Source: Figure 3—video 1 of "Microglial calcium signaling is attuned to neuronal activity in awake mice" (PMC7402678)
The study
The authors use two-photon microscopy through a cranial window over the somatosensory cortex of head-restrained mice to follow calcium in microglia (cell bodies and processes) while neuronal activity is changed by drugs or chemogenetics.

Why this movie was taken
It belongs to the general anaesthesia experiment. A GCaMP6s;Cx3Cr1 CreER-eYFP mouse with a window at least 4 weeks old is imaged awake for 10 min (label "Baseline"), then given isoflurane by nose cone (4% induction, 1.5–2% maintenance; label "Isoflurane") for 30 min. Microglia express the calcium sensor GCaMP6s (brighter when calcium rises); a weak constant eYFP signal is collected in the same channel. Single panel, shown in a dark-purple-to-yellow/white scale that appears to code intensity (no colour key is given). Imaging was 55–75 µm deep (layer I), at 1 frame per s; the 354 movie frames span about 40 min on the printed clock, roughly 7 s apart. Scale bar 20 µm.

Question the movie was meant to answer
Does calcium signal in microglia differ between the awake and anaesthetised periods, and if so, when and in which parts of the cells?

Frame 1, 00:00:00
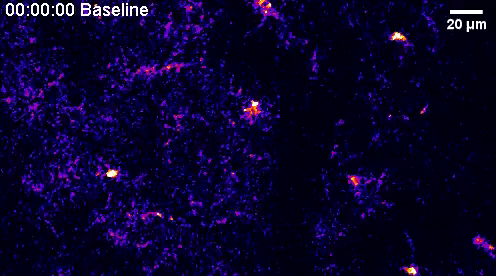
Microglia, the brain's resident immune cells, are being filmed in layer I of awake somatosensory cortex, among dendrites, axons, astrocytes and few neuronal cell bodies. Each has a small soma and fine branching processes that continually survey its own territory. Their processes carry receptors for ATP/ADP and for noradrenaline, so neuronal activity can reach them through purines and neuromodulators. Gq-coupled receptors such as P2Y6 can release calcium from the ER through IP3, and store-operated entry can prolong the rise. In other in vivo work, resting microglia show only sparse spontaneous calcium events. Isoflurane will suppress neuronal firing and arousal-linked noradrenaline release, testing whether microglial calcium follows neuronal activity down, or instead responds to its loss, and whether somata or processes respond.

At this awake starting point the network looks mostly quiet. Several compact somata, about 8 µm across and mostly tens of micrometres apart, stand out, while the territories between them hold only faint, broken process signal. A few short process-like segments are brighter, including a curved one below the brightest soma in the close-up, possibly local calcium events. One frame cannot separate raised calcium from constant eYFP, or from autofluorescence in the somata, so these levels serve as the reference for later change.

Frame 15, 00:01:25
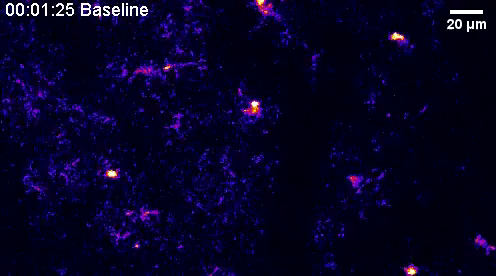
The awake microglia stay quiet: over these 85 s no soma shows a clear calcium transient, and no wave spreads through a cell's arbor or between neighbours. The brightest somata hold nearly the same level throughout, which fits low resting calcium plus constant eYFP or autofluorescence. The soma right of centre only flickers.

The curved process below the bright soma remains visible, its bright points shifting slightly before it looks dimmer and shorter at the end. Its persistence weakens my earlier suggestion of a brief calcium event; a stable process carrying baseline fluorescence is more likely, with small changes from process motility, focus or local calcium. A bright spot on the long process in the upper left also persists, so it could be a varicosity or a sustained microdomain.

The fine speckle between cells falls within the first 5 s, too fast and too uniform to be a network-wide calcium drop; the opening frame is probably just noisier, so later frames make the better baseline.

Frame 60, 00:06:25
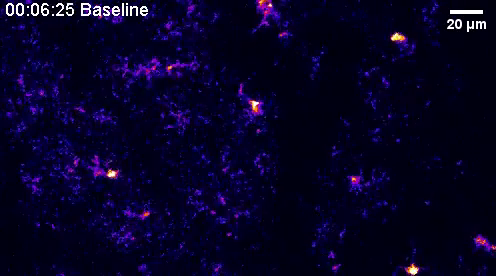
Awake microglia remain mostly quiet, but one cell now shows what may be the first local process events. Beside the bright soma in the lower left, short proximal branches brighten nearly twofold at 04:45 and are back down by 04:59, then roughly double again at 06:11 and fall within about 7 s. The soma hardly changes and the rest of the arbor does not follow, so the signal stays within a few micrometres of the cell body. This fits calcium microdomains, probably brief receptor-driven ER release or local entry that is buffered and pumped away before it spreads. A branch swinging through the focal plane could look similar, but the surrounding processes hold their level at both moments, so a shift of the whole field is unlikely. The near-saturated soma could hide a small rise.

The soma right of centre brightens modestly around 02:19, dims, then partly recovers; focus shifts could explain this. The long upper-left process keeps its bright spot, favouring a stable structure over a transient. Neighbours show no shared rise, so the awake reference is sparse, local and unsynchronised activity.

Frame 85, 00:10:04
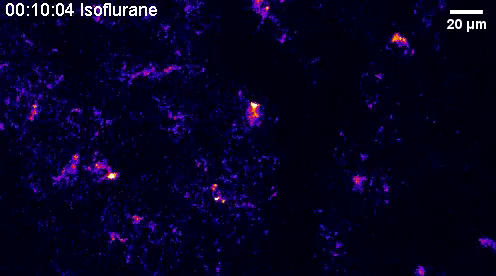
The microglia stay sparsely and locally active to the end of the awake recording. A process beside the soma right of centre brightens from 08:19 and peaks near 08:59 at about five times its usual level, while its soma barely changes, consistent with a local calcium rise. Around 07:45 many processes dim together, including the lower-left branches, so the focal plane probably dipped briefly; the lower-left flares at 04:45 and 06:11 were not shared in this way and remain candidate calcium events. At 08:39 the long upper process shows, for under 14 s, a rounded body with a curved stem ending at its bright spot. It is probably a microglial soma that the plane only grazes, so either a focus change or a short somatic calcium rise could have revealed it.

No images cover 09:05 to 10:04, when the isoflurane label appears, and by 10:04 the field has changed in one step. The soma at the bottom edge loses about four fifths of its signal, the lower-right one about half, and the central one shows a broader body, so the imaging plane most likely moved while anaesthesia was set up. Brighter processes beside the lower-left soma, at the far left and below the central soma may be newly in focus, newly active, or both. Later frames must show whether they flare and fade.

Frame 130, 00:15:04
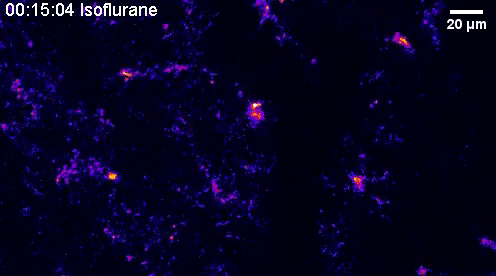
Microglial processes are active at scattered sites through the first five minutes of isoflurane, without a matching flare in the nearby somata. A short process below the lower-left cell flares around 10:37. That cell's proximal branches roughly double at 11:24–11:44, rise again at 12:37–13:04 and are low by 15:04. Small points below the central soma keep changing place and flare again at 14:37, and a separate group farther down lights up at 13:37–14:17 and is gone by 15:04. The left end of the long upper process lights on and off from about 11:51.

These staggered flares suggest local calcium microdomains without a synchronous wave. In the left half of the field, clear flares occupy about three times as much of the process area as in the awake period; the right half shows no such increase. The plane is not the awake one, however: the bottom-edge and lower-right somata stay far dimmer, while the soma right of centre becomes about twice as bright as when awake. Partly different processes are therefore being compared, although a plane shift alone poorly explains flares that reverse within a minute.

Falling neuronal activity or noradrenaline may be driving them, though isoflurane could act directly.

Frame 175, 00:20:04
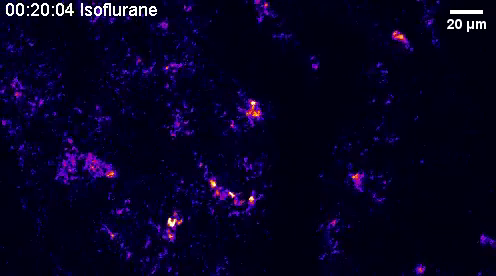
Ten minutes into isoflurane, microglial processes show stronger and recurring local calcium signals, and one soma has briefly joined. At 15:10–15:24 an arbor at the left edge lights up across about 35 µm. At 15:17 the lower-left soma rises by about 60% for some 15–20 s with its own proximal branches, while the central soma stays level. This favours a calcium rise in that soma over general refocusing, and the near-coincidence could reflect a shared stimulus or chance.

Elsewhere the signals stay in processes. A low site flares at 15:17–15:50, a branch tip left of the central soma is bright from 16:37 to about 17:10, and the low cluster rebuilds from about 18:44, flaring on and off and outshining most somata by 20:04. Along the branched process below the central soma, three points stand out over about 25 µm at 20:04. Repeated flares at one site suggest local release or entry followed by clearance.

Reduced noradrenaline is a plausible trigger, since adrenergic blockade raises microglial calcium in awake cortex [PMC10849959]. Isoflurane could also act directly: at clinical doses it blocks the microglial THIK-1 channel and depolarises these cells in slices [PMC5783715]. Neither is measured here. The fuller arbor beside the lower-left soma could be raised calcium, a changed plane, or the process lengthening reported under isoflurane [PMC6513965].

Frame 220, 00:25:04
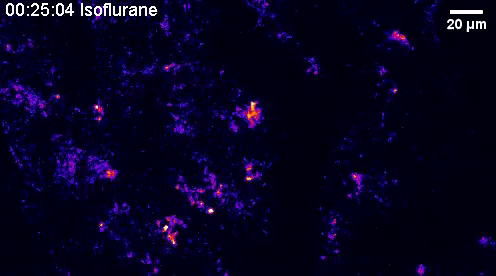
Fifteen minutes into isoflurane, microglial processes sustain repeated local calcium signalling at more sites, while the somata do not flare with them. The low cluster peaks near 20:57, falls by 21:37, recovers fully by 22:04, is quiet from about 23:11 to 24:04 and rises higher still at 24:44. Its brightest part alternates between upper and lower branches, suggesting that neighbouring microdomains release and clear calcium semi-independently.

Other territories fire at their own times. The site left of the central soma jumps about fourfold at 21:31 and fades within half a minute. At 21:57 the branched process below the central soma and the far branches beside the lower-left soma brighten together, so unrelated sites sometimes coincide. A short process beside the low cluster flares near 22:31 and again at 23:17. No continuous front joins these sites.

The central soma changes little, so refocusing explains such brief flares poorly, but the somata at the upper right and right of centre have been fading for several minutes, so the plane is probably drifting slowly beneath the activity. The wider set of branches visible below the central soma by 25:04 could therefore be raised calcium, process movement or a new plane. The persistence fits a continuing stimulus, probably reduced neuronal activity or noradrenaline, but a direct isoflurane effect remains possible.

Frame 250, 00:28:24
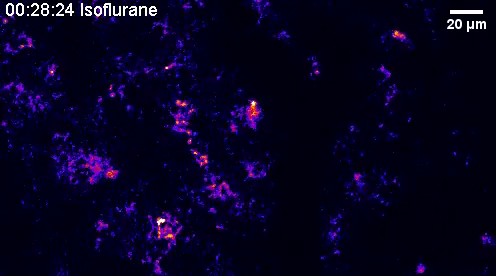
Eighteen minutes into isoflurane, several microglial territories fire almost together, the nearest thing so far to a shared burst. The low cluster rises about twofold at 26:44. Seven seconds later the arbor below the central soma and the curved process left of the cluster nearly triple, and an upper process begins to brighten; the first three fade by about 27:24. They lie tens of micrometres apart and no front is seen crossing between them, so a common stimulus such as local ATP release, or chance overlap, is likelier than a wave through the network.

Local firing then resumes. A site just below the low cluster is bright from 27:24 to 28:04. The arbor beside the lower-left soma is highest in its far branches at 25:37, close below the soma at 26:11 and along the upper branches at 27:17, yet that soma barely changes. The curved process had also flared at 25:37.

A string of bright points appears left of the central soma: its middle and lower sites light at 27:51, and the upper site only at 28:24, when it spans nearly 40 µm. Calcium may have spread along a process, or separate sites may have fired in turn.

The central soma holds nearly steady over these minutes while the one right of centre keeps fading, so slow focus drift continues but cannot produce such fast flares. They fit repeated IP3-driven release or local entry with rapid clearance; the trigger remains unmeasured.

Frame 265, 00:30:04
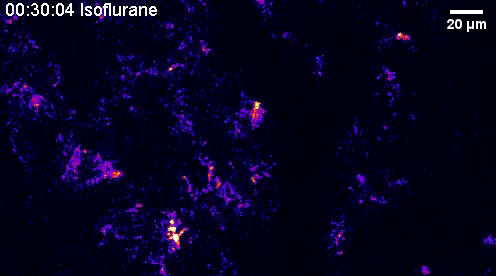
Twenty minutes into isoflurane, microglial processes produce some of the strongest calcium signals so far, and whole process segments light up. A curved process of about 15 µm, to the left of the low cluster, is faint at 29:11, bright along its length from 29:31 to 29:57, and nearly gone by 30:04. It probably repeats the flares at 25:37 and 26:51. Calcium thus stays raised for at least 20 s before clearance, longer than a single brief release would suggest, so repeated IP3-driven release or store-operated entry is plausible. An upper-left process stays bright even longer, from 29:11 to 29:51.

The low cluster dims by 28:57, while a site just below it flares, then rebuilds from 29:17 into a saturated branched process that is still bright at 30:04. Its overlap with the curved process could reflect a shared cell or stimulus, or chance.

Along the string left of the central soma, the middle and lower sites switch off together by 28:37, the upper site relights alone at 28:51, and the arbor at the string's lower end flares from 28:44 to about 29:31. That order favours separate sites over a travelling wave. The central and upper-right somata change little over these two minutes, so refocusing explains these flares poorly.

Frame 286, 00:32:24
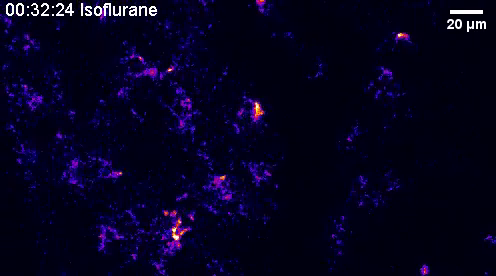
Twenty-two minutes into isoflurane, microglial processes keep firing local calcium signals, and neighbouring processes take turns. The curved process beside the low cluster flares briefly at 30:17, then weakly at 31:04 and 31:37. A second short process, roughly 20 µm away toward the lower-left soma, lights along its length at 30:24–30:44 and again at 31:04–31:11. Each site repeats within about a minute, which suits cycles of IP3-driven release or entry followed by clearance. The low cluster is strongest at 30:44–31:31, dips by 31:44 and soon recovers.

A sequence runs down the string left of the central soma: its upper site flares at 30:57, a site about 22 µm lower at 31:17, and the arbor below the central soma at 31:24–31:37. That would be roughly 1–2 µm per second if it travelled. However, the stretch between the first two sites stays dark and the upper site relights at 31:44, so linked but separate release sites are likelier than a continuous wave. Another upper process flares at 32:04.

The central soma is steady, but the lower-left soma and its arbor dim together by 32:24, and the upper-right soma and the one right of centre also lose signal. A shared loss of this kind points to focus drift or bleaching more than to falling calcium.

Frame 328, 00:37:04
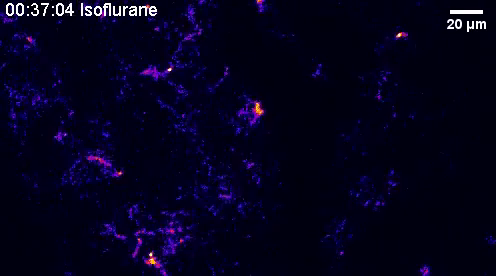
Twenty-seven minutes into isoflurane, microglial processes still signal strongly, but in bouts separated by lulls. The low cluster quiets by 33:57, is partly active at 34:44, quiets again by 35:31, then lights many branches over nearly 30 µm at 36:17. By 37:04 it has faded while a site just below it is bright. The curved process to its left flares again at 34:17–34:51. Return to low signal between bouts fits repeated release or entry followed by clearance, rather than calcium overload or permanent process extension.

Activity also involves other territories: branches beside the lower-left soma at 32:57, a star-shaped group below the central soma and a lower-right process near 33:11, and a branch beside the lower-left soma at 37:04. Along the string left of the central soma, the lower site peaks at 35:24 and the upper one at 35:31–35:57, the reverse of the order at 30:57–31:17. A fixed direction of spread is therefore unlikely. The star-shaped group could include a dim soma, so somatic involvement cannot be excluded there.

The plane has drifted far: the somata at the lower left and right of centre have lost most of their awake signal, while a body and stem in the upper left are coming into view. Drift cannot make sites flare and reverse within a minute, but it does change which processes are sampled. Continued signalling suggests a lasting stimulus, probably altered neuronal or noradrenergic activity, though direct isoflurane action remains possible.

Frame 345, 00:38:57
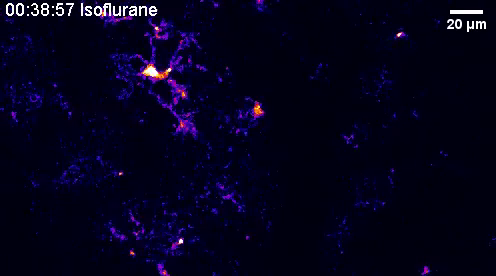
One microglial cell in the upper left now raises calcium through its soma and much of its arbor, the first clear whole-cell event in the movie, and the rise appears first in its processes. At 38:51 its lower branches are already at about twice their resting signal, while the soma is still within its usual range; by 38:57 the soma has more than tripled and saturates, and branches are lit over about 65 µm, including a lower branch ending roughly 40 µm away. The central and upper-right somata barely change, so this is neither a focus shift nor a network-wide wave. The order fits process signals converging on the soma, perhaps by regenerative IP3-driven ER release, or a strong purinergic stimulus that reaches the processes first. With about 7 s between frames, the exact starting point and speed remain unknown.

The tip of that lower branch matches the upper site of the string left of the central soma, so its repeated earlier flares were probably local events in this same cell. The string's lower sites lie beyond the branch and stay quiet now, so they probably belong to another cell.

Elsewhere signalling stays local: the branch beside the lower-left soma fades by 37:44, and the site below the low cluster, bright through 38:04, is nearly gone by 38:17. Somata can therefore join, but rarely.

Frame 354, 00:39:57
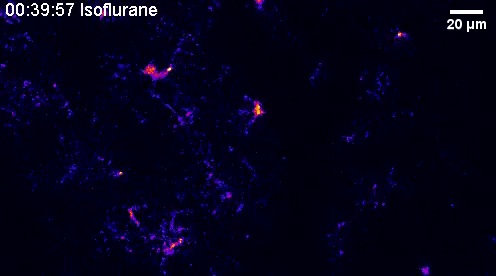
The upper-left microglial cell clears its whole-cell calcium rise within about half a minute. At 39:11 its stem nearly matches the soma and most branches are still lit, though the lower branch end is already below half its peak. By 39:17 the branches have lost most of their rise and the soma about half; by 39:24 the branches are back to rest and the soma is close to it, settling slightly above its earlier level. Thin processes probably clear calcium faster because pumps serve a small volume, although the lag is only about one frame (7 s) and the saturated soma could exaggerate it. Local control soon returns: the end of the lower branch relights alone at 39:51 and is still weakly active at 39:57. The bright tip of the stem persists between events, so it is more likely an autofluorescent inclusion or constant eYFP than a calcium microdomain.

In the low territory, the curved process and a site in the low cluster, about 40 µm apart, flare near 39:37. The curved process fades by 39:51, and a neighbouring process is lit at 39:57.

The movie ends with local process calcium events more frequent under isoflurane than awake in the left half of the field, from within minutes of the change, although the plane sampled is no longer the awake one. Lost neuronal activity or noradrenaline could be responsible, but nothing here reports either, and direct isoflurane action is not excluded.

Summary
Microglia survey layer I with fine processes whose purinergic and noradrenergic receptors can couple neuronal activity to calcium, through IP3-driven ER release and store-operated entry. In the awake mouse (00:00–09:05) they were mostly quiet, with a few brief local process flares (04:45, 06:11, 08:59). No frames cover 09:05–10:04, and the field changed in one step across that gap, so the imaging plane probably moved as isoflurane was set up. Under isoflurane, scattered processes flared and faded independently from the first minutes, then more strongly and repeatedly: a low cluster, a nearby curved process and its neighbour, and a string of sites left of the central soma. Several territories fired almost together at 26:44–27:04, and lulls separated later bouts (32:24–37:04). Somata seldom joined: the lower-left one briefly at 15:17, and one upper-left cell throughout its arbor at 38:51–39:17, where the rise appeared in processes about 7 s before the soma saturated.

The plane kept drifting. The lower-left, right-of-centre and lower-right somata lost most of their signal, the upper-right one faded to about a quarter, and the upper-left one came into view. Some bleaching may add to this. Drift poorly explains flares that reverse within a minute.

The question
Partly. Local calcium events are more frequent under isoflurane, mainly in processes and mainly in the left half of the field. There, clear flares occupy about 1% of the process area when awake, about 3.5% in the first minutes of isoflurane and about 7% from 19 to 32 min, while downward fluctuations show no rise in those first minutes. The right half shows no increase for the first 18 min; a sideways shift of the field makes its later values unreliable. Overall brightness falls rather than rises, so the change is in transient events, not in a general glow. Most somata show no matching rise; the exceptions are the lower-left soma (15:17) and the upper-left cell (38:57).

The size and onset are uncertain because awake and anaesthetised frames do not sample the same plane. The movie shows one field, without a time-matched awake control or recovery. It cannot tell whether lost neuronal activity, lost noradrenaline or isoflurane itself is the cause. Adrenergic blockade raises microglial calcium [PMC10849959], and isoflurane blocks microglial THIK-1 channels in slices [PMC5783715], so both routes are plausible.

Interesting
1. Recurrent hot spots. The low cluster, curved process and string flare repeatedly while the right side stays quieter. Local purine release, a nearby vessel or cell-to-cell differences could explain this. Recurrence is fairly certain; the cause is a guess, and uneven optical access could contribute. Along the string the order of firing reverses between bouts (30:57–31:17 against 35:24–35:37), which argues against a fixed direction of spread. Test: image ATP sensors and vessels alongside calcium, then re-image the field in a second session.

2. A whole-cell event that appears first in processes. Local signals may occasionally recruit enough release sites to invade the soma, or a strong local stimulus such as minor damage may reach the processes first. The event is clear, but it happens once and the lead is a single frame. Test: fast volumetric imaging without frame gaps, with P2Y receptor blockade or IP3-receptor 2 loss.

3. Processes clear before the soma. Small volume and dense pumps could make processes independent compartments. Confidence is low to moderate, since the lag is about 7 s and soma saturation could exaggerate it. Test: measure decay times over many events with a non-saturating display and a calcium-insensitive reference fluorophore.

